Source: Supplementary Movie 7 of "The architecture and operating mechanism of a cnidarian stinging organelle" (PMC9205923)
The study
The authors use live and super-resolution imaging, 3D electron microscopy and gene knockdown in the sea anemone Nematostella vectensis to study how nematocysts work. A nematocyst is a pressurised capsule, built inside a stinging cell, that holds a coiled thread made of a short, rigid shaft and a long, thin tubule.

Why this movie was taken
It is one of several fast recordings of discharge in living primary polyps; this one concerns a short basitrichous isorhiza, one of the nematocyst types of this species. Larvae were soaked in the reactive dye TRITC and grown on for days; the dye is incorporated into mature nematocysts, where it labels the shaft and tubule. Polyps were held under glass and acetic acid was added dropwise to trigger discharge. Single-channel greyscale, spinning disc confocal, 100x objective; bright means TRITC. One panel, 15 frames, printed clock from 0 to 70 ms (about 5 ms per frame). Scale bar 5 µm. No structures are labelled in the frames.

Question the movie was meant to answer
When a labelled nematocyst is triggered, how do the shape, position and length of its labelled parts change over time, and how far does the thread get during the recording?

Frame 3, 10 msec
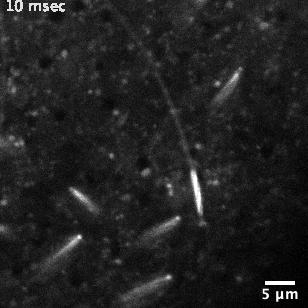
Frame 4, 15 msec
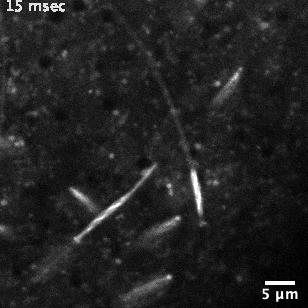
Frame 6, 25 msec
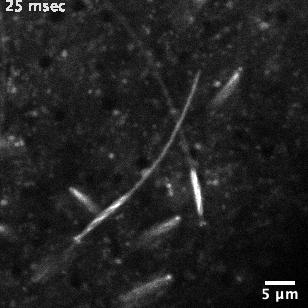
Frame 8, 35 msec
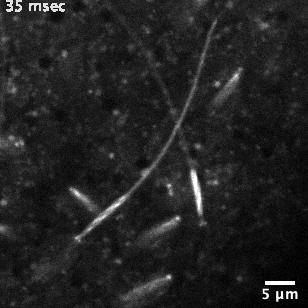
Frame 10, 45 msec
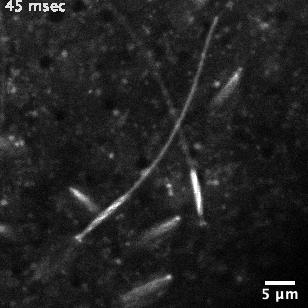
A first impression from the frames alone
The fired nematocyst recoils, then its opening creeps back while the stalled thread shortens. Seen: the base of the fired nematocyst lies about 0.6 µm behind its apical spot in the first frame after discharge. It returns close to the old position by 70 ms, while loaded neighbours stay still. From 40 ms the tip also draws back by about 0.6 µm, so the thread shortens by nearly 1 µm. Inference: shaft ejection may kick the capsule backward against a springy cell or cytoskeletal mount, which then relaxes over tens of ms. The thread, inflated by capsule pressure, may shorten elastically as that pressure drops. If so, the return time would report the stiffness of the stinging cell's anchorage, and the tip retraction would report pressure loss. The background mentions neither. The shifts are only a few pixels, and splaying flaps or a tilting tip could mimic them.

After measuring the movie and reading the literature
Fired stinging thread shortens slightly after it stalls
In the two sea anemone stinging threads whose two ends could both be followed (2 of 2), the stalled thread drew in by about 2-3% while the capsule's opening crept forward by about half a micrometre; the cause is untested.

First, what could not be tested. The capsule wall and thread wall are unlabelled, imaging is one plane at 5 ms, and no tool calls remain. The cause of the movements, and whether the thread pulls the capsule, are therefore inference.

A nematocyst fires within milliseconds, and its thread then turns inside out. The reader noticed that afterwards the opening of the fired capsule creeps and the thread tip draws back. Both movements are in the pixels.

The opening, a T-shaped pair of bright lobes, moves forward almost linearly by 0.6-0.75 µm between 15 and 70 ms, with nearly constant width. The tip is furthest at 40 ms and then retreats 0.8 µm. From 40 to 70 ms the thread shortens by about 1.1 µm in 46 µm, of which bending explains 0.07 µm. Neighbours are still, mostly within 0.03 µm, though one control edge drifts 0.15 µm.

Movie 11, another short basitrich, repeats the pattern: base forward 0.30-0.45 µm by two methods, tip back 0.76 µm with more noise. The full pattern is thus seen in 2 of 2 threads with both ends visible. An inner bright front still advances while the outer tip withdraws, so this is not a reversal of eversion.

The base creep is less general. Over all eight events, it is clearly forward early in four, confounded by drift in one, and slightly backward at first in three: the blocked thread of Movie 10, the short Movie 5, and one Movie 6 event that later moves forward.

The reader proposed a kicked capsule on a springy mount plus a deflating thread. The opening does first appear behind the old apical spot in both short basitrichs, but the kick itself is not resolved. I slightly prefer one process (about 45%): the extended thread contracts and its ends approach each other. Against it, base creep begins while the tip is still advancing, and the two movies distribute movement along the shaft differently. Return of the mount remains a serious rival (about 30%). Reading anchorage stiffness or pressure from these curves is not justified.

The parts of the paper I read, with Figs. 2 and 3 and word searches of two supplements, do not report it. The nearest result I opened is contraction of Myxobolus polar tubules, whose authors say it is unknown in free-living cnidarians. What remains new is a much smaller shortening in two Nematostella threads.

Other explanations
1. Capsule kicked back, then slow elastic return of its mount, independent of the thread (about 30%). For: the opening first appears behind the old apical spot in 2 of 2 short basitrichs, and creep starts at once. Against: the kick falls between 5 ms frames; the capsule wall is unlabelled; the old spot may be the shaft tip or closed flaps; Movie 10 drifts the other way; tip retraction still needs its own cause. Both processes may occur.

2. Capsule shrinkage or extrusion from the cell moves the opening (about 10%). For: Hydra capsules shrink to about 50% after discharge. Against: shrinkage about an anchored base would move the opening backward. Extrusion is untested.

3. Flap splaying, tilt, drift or edge-fit bias (about 10%). Flaps: T width is nearly constant. Drift: neighbours are still, but one control edge drifts 0.15 µm. Tilt: losing 3% by tilting the whole thread needs about 14° and about 11 µm of defocus (geometry, inferred), yet the tip stays sharp. Local three-dimensional curvature is not excluded.

4. Dimming or inner tubule movement mimics tip retraction (about 5%). Against: the main tip zone brightens, and in Movie 11 an inner bright front advances while the outer tip withdraws. For: in Movie 11 the tip zone itself does not brighten and dips slightly, from about 46 to 39-45 grey levels.

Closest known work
PMC5064783 (opened, passages around search words): Myxobolus polar tubules, homologous to nematocyst tubules, extend and then contract. M. klamathellus shortens about 10%, then to about half, over roughly 0.3 s, and an anchored contracting tubule pulls the spore toward the anchor. It states that no free-living cnidarian had been shown to have contracting or elastic tubules. Same: extension, then shortening, possibly drawing the capsule along. Different: parasite spores and a large, slow contraction. What is left as new: a 2-3% shortening over tens of ms in 2 Nematostella threads.

PMC4321713 (opened, passages): Hydra capsule shrinks to about 50% after discharge; elastic Cnidoin is in capsule walls and tubules (abstract). No thread shortening or capsule displacement in the passages returned.

PMC9205923 (source, opened): not reported.

PMC3944512, PMC5566210 and PMC6722915: not opened, search openings only. Papers outside the open collection could not be checked, so absence from print is not established.

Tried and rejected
Two-dimensional template tracking gave no output; axial profiles replaced it. Tracking inside the featureless tubule is unreliable. A 3% width change is below the resolution of the width fit. A simple frame-difference count in Movie 6 was swamped by noise, so a step detector was used. Whole-patch registration in Movie 10 was contaminated by static objects and the new tubule, so edge fits were used. The Movie 5 base fit failed. Withdrawn after rechecking: my earlier count of forward creep in 4 of 4 Movie 6 events. One event first moves backward and one is confounded by local drift.

